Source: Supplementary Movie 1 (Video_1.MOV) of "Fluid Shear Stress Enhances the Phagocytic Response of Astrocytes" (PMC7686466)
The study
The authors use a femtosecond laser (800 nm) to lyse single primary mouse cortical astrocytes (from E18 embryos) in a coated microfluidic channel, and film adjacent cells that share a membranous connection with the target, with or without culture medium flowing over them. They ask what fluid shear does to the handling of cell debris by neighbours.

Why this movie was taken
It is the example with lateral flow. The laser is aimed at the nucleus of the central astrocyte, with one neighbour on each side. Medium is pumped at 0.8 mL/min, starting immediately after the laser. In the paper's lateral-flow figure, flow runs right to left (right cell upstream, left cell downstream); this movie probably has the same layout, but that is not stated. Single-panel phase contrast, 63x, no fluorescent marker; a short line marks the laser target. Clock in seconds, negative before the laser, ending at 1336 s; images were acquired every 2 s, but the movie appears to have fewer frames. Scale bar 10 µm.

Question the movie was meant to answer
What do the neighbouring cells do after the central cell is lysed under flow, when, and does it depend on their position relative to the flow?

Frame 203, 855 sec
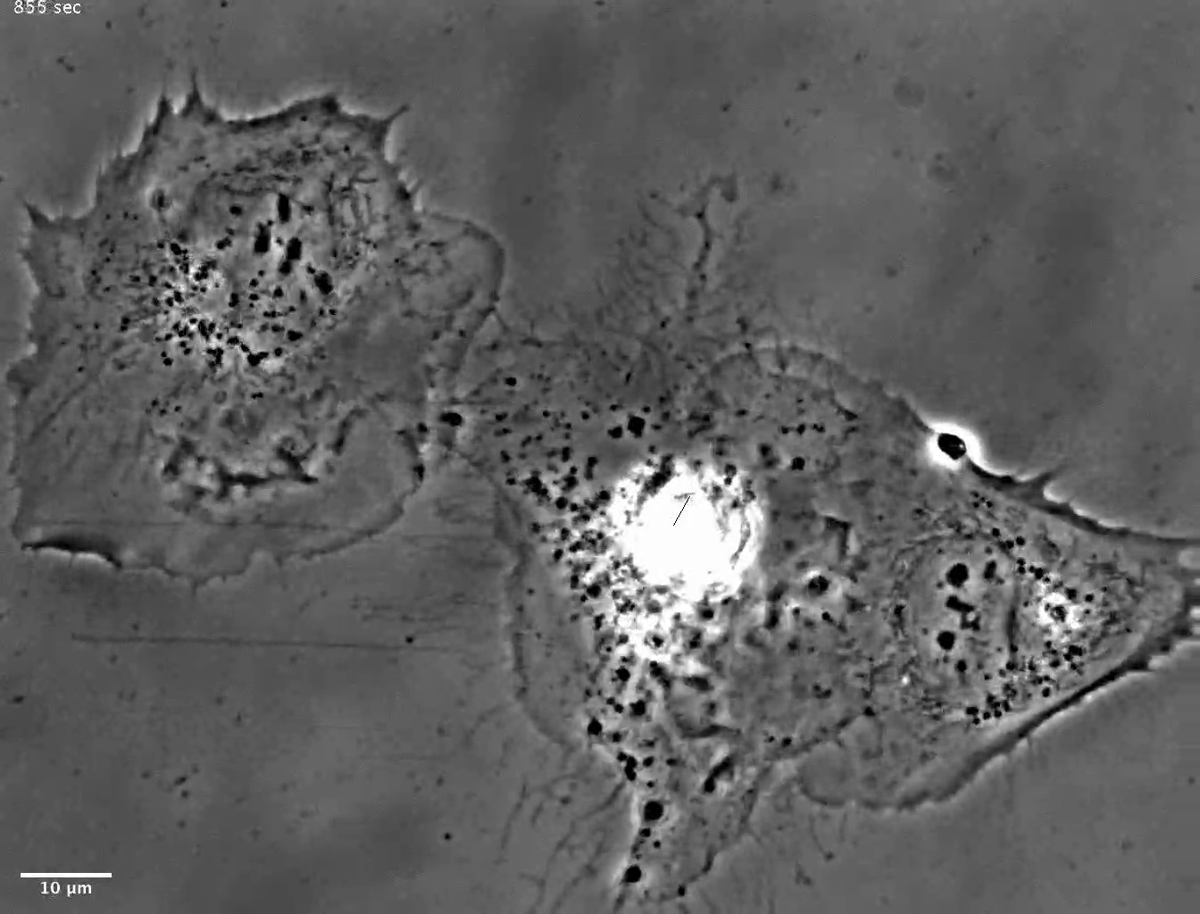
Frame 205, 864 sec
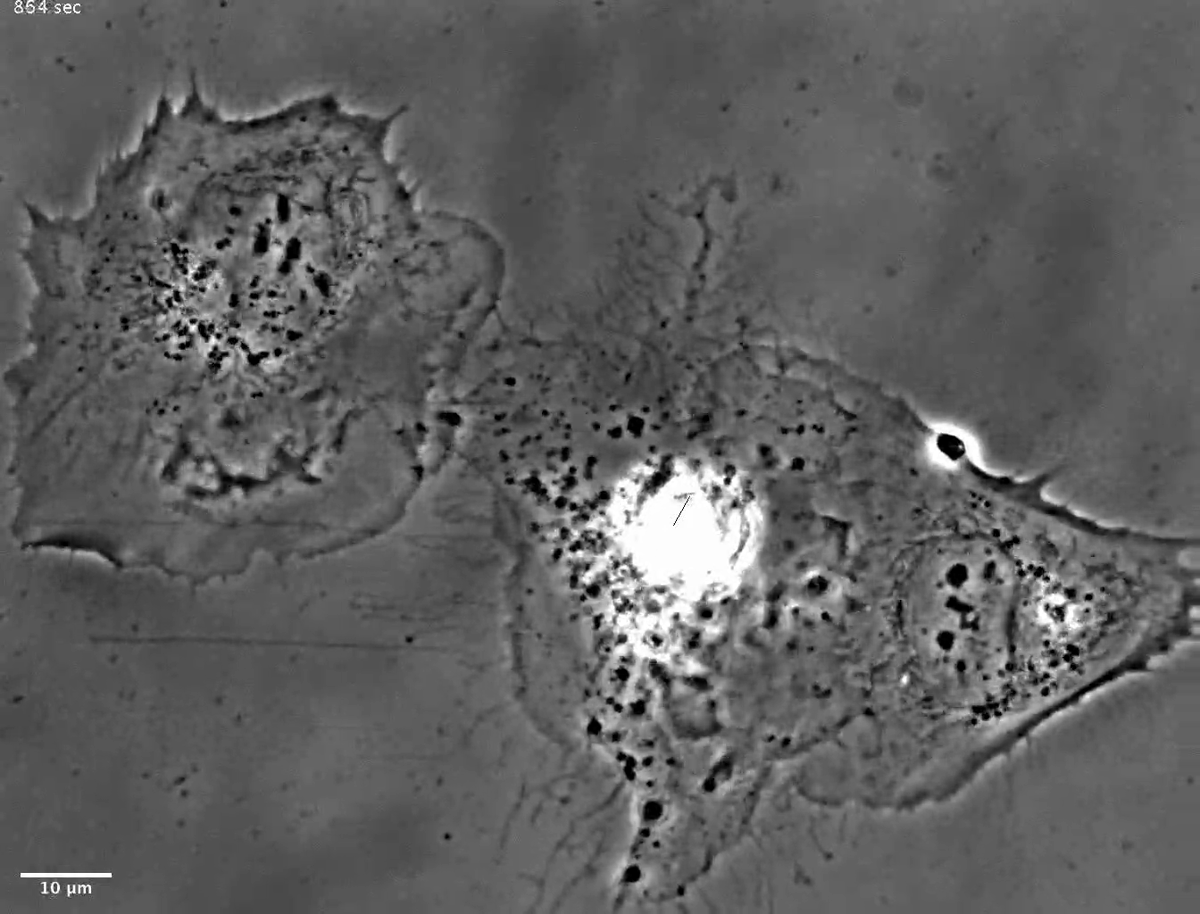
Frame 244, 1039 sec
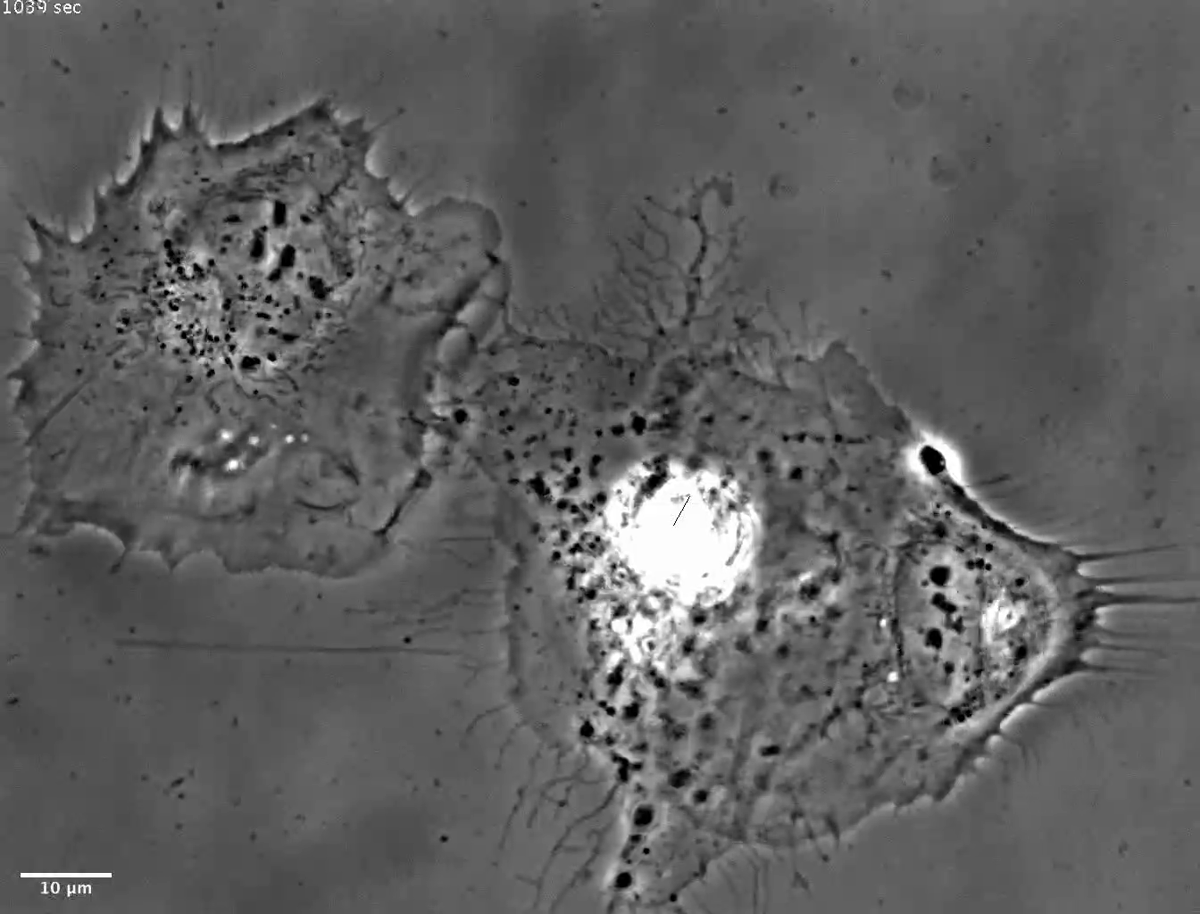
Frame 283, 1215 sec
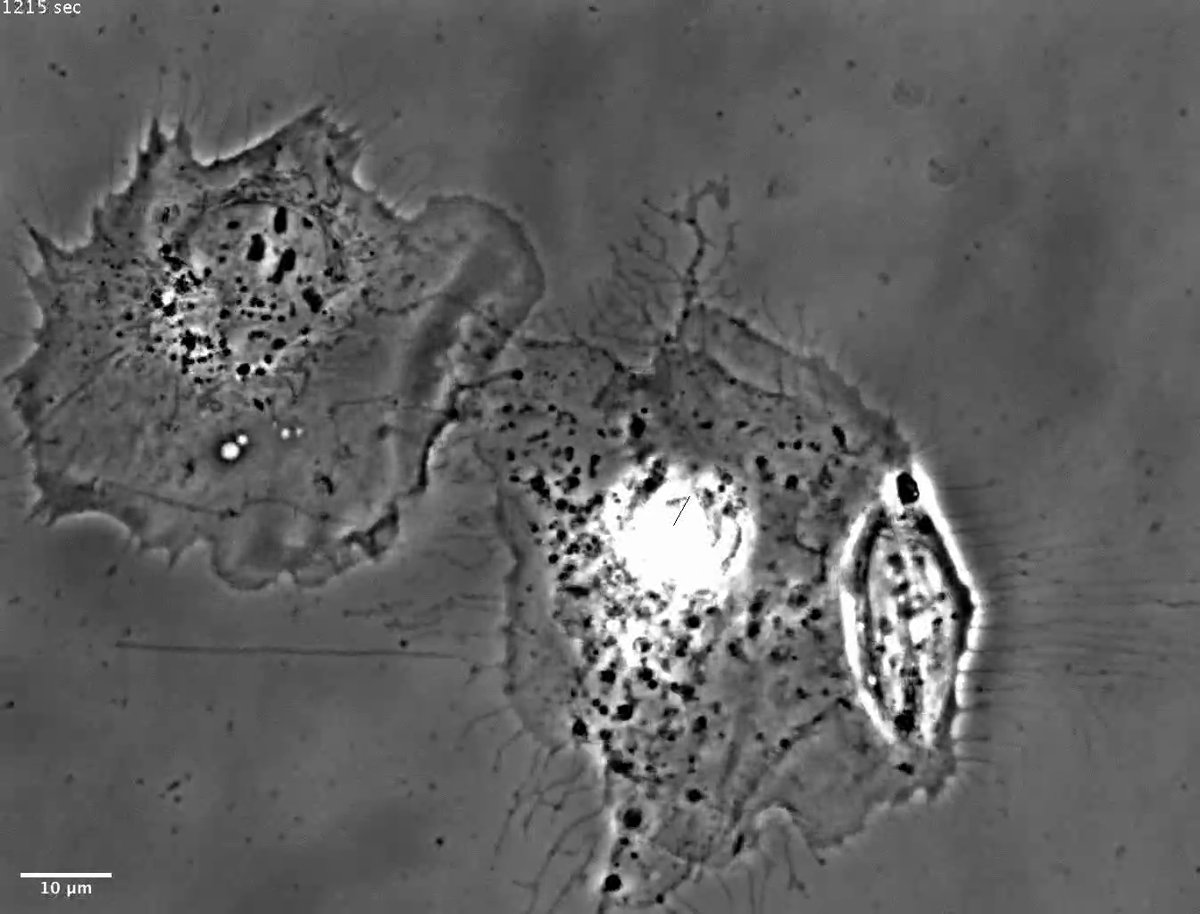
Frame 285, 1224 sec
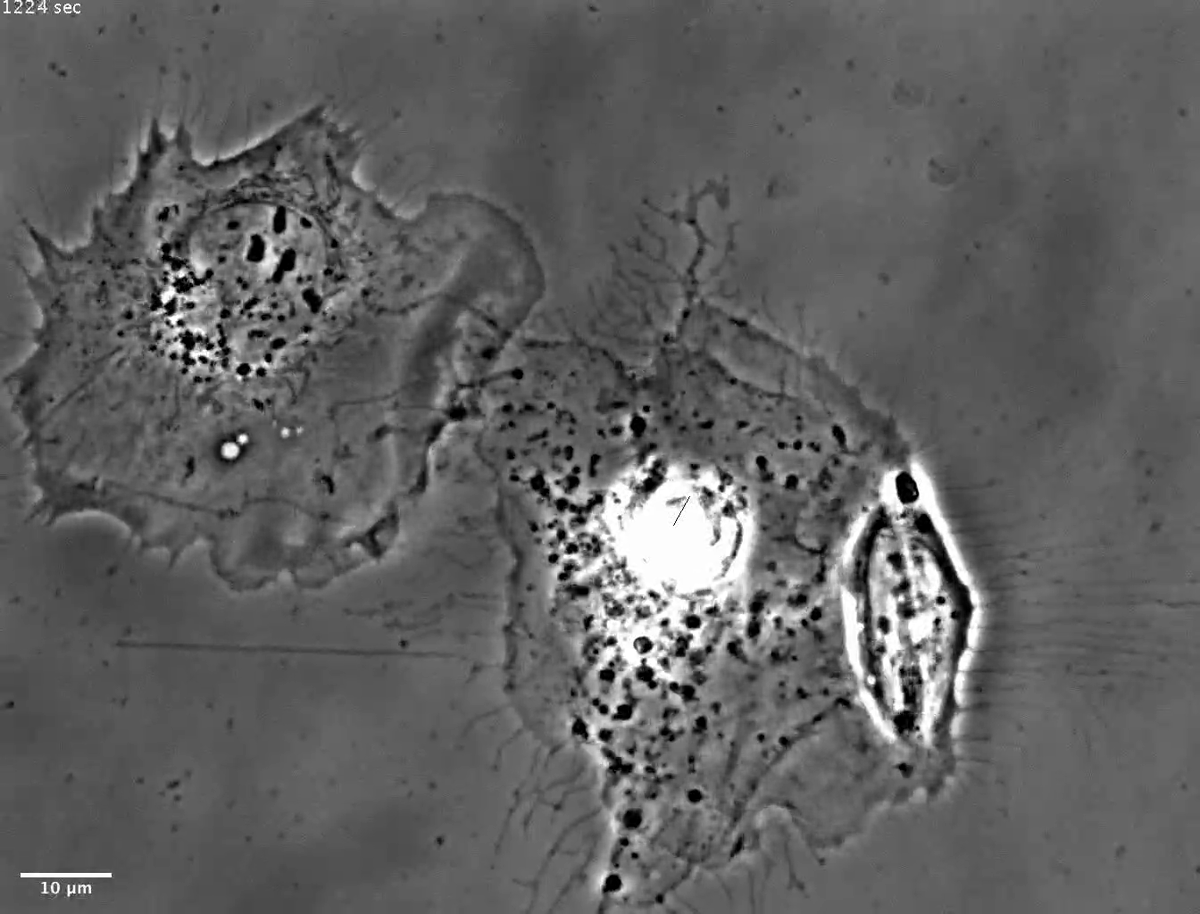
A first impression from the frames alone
A dorsal fold network closes into a rough ring, condenses, and is replaced by refractile vesicles far from the carcass. Seen: patchy folds at 773-819 s gather into a crescent at 855 s and a rough closed network about 10 µm across at about 891 s. This shrinks around bright points at about 936-978 s, leaving a few persistent refractile spots, one of them larger by about 1156-1215 s. Known: collapsing circular dorsal ruffles can seal macropinosomes. Inference: the downstream cell may handle soluble products carried by flow through fluid uptake, while the upstream cell handles attached debris by spreading. That would be a division of labour set by position. The notes describe the ridge and spots, but not this ordered sequence or its possible meaning.

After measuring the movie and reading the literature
Surface folds collapse into vesicles in downstream astrocyte
In one astrocyte downstream of a killed neighbour, surface folds gathered once into an open crescent about 20 µm behind the edge facing the dead cell and gave way to bright vesicles, two of which appeared to merge; the source paper already marks these as endocytic vesicles, and the upstream cell also has some.

Everything here rests on one downstream cell and one event. No tracer, marker, inhibitor or unlysed control exists in this movie, so cause, cargo and mechanism are untested.

A floating body crosses right to left, so the left neighbour of the lysed astrocyte is downstream. Its lamella bears scattered folds at 773-819 s, which gather into a crescent by 855 s and a branching V by about 890 s. The figure contracts, and bright round spots appear in and beside its arms and outlast it. Fold contrast rises and falls while bare background stays flat. Compact spots go from below 0.5 to 4-6 per frame; 3 of 8 tracks starting at frames 204-245 last to the end.

Three details change. The folds never close into a ring. The sharp network at 891 s partly reflects refocus. The one larger spot follows an apparent merger of two at about 1129 s, with steady summed intensity. Contact alone can mimic merger in the thresholded data, and a focus dip later changes intensity.

Does each spot come from the folds? By eye, yes. By measurement, only weakly: against all dark folds, 0 of 8 track starts were closer than chance; against the main fold alone, chosen afterwards, 6 of 8 ranked below 0.25, and two began 4-6 µm away.

The likely reading is a dorsal ruffle patch giving macropinosome-like vesicles, a known sequence in other cells. Fluid content is inference. Solid fragments carried by flow remain possible, because this laboratory found labelled DNA in such vesicles in static culture.

The proposed division of labour is not supported. The one upstream cell ruffles earlier and carries at least two long-lived spots. The paper arrows vesicles in both cells of this same field and finds no significant timing difference. Because flow starts with the laser and only about 21 s precede it, lysis itself cannot be assigned as the trigger.

Figure 1E already labels this crescent as endocytic vesicles, and the nearest earlier paper reports ruffling, vesicles, vesicle merger and macropinocytosis as a possible reading. What is left is narrow: in this cell the vesicles form about 20 µm behind the carcass contact, whereas the scoring rule requires vesicles at the periphery near debris. Dextran plus a pre-labelled target, over many cells, would show whether that matters.

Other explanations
1. Phagosomes holding solid fragments carried by flow, about 20%.
For: PI-stained DNA and acid-dye signal in vesicles of responding astrocytes in static work (PMC5927416); a streak crosses the folds at f204.
Against: no particle is seen to stay, and spots arise about 20 µm behind the contact. Cargo untested.

2. Trigger is spontaneous or due to shear alone rather than lysis, about 35% (a question of cause, compatible with the vesicle reading).
For: only about 21 s before the laser, and flow starts with the laser.
Against: the paper reports minimal vesicles before lysis, too short here to test.

3. Focus or compression artefact, under 5% for the whole sequence. Explains the sharpening at f212, the flash at f204 and the dip at f273-274; not tracks lasting to f310.

4. Particles or blebs outside the cell, about 5%. Against: spots hold position under flow.

5. Two overlapping spots rather than fusion at f264, about 15%. Against: they remain a single compact object from f264 to about f290 and intensity is steady. Thresholded spots merge again with a neighbour at f294-302 and separate at f306, showing that contact can mimic merger.

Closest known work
Nearest: PMC5927416 (same laboratory, 2018; opened by passages). Static culture: ruffling consistently gave endocytic vesicles in responding astrocytes; acidic vesicles merged into a larger one; PI-labelled material inside; macropinocytosis named as consistent. Left as new: under flow, one interior fold patch about 20 µm behind the contact, in 1 cell.

PMC7686466 (source, opened): same cells, vesicles arrowed; order and merger not described.

PMC5481797 (opened by passages): circular dorsal ruffles contract and leave white macropinosomes in phase contrast; closed rings, no lysis.

PMC8355319 (opened by passages): several macropinosomes per ruffle area, fusion of neighbours; macrophages.

PMC7481337 (same laboratory, 2020; opened by passages): calcium at ruffles and vesicles; no flow.

PMC3312890 (abstract only): astrocytes engulf whole dead cells.

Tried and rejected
- Closed ring: rejected (enclosed area).
- Division of labour: not supported; the 1 upstream cell has earlier folds and spots.
- Co-location of track starts with all dark folds: null, 0 of 8. Repeated post hoc with the largest fold only: 6 of 8 below rank 0.25. Both reported; second mask ignores rows above y = 445.
- Floating body at f76-79 as a deposit: passes through. Flash at f204: one frame.
- First tracking run printed nothing; redone. Upstream automatic counts are contaminated by carcass granules and later rounding, so no upstream-downstream rate is claimed.
- Searches for dorsal ruffles or macropinocytosis in astrocytes and under shear found no closer case.

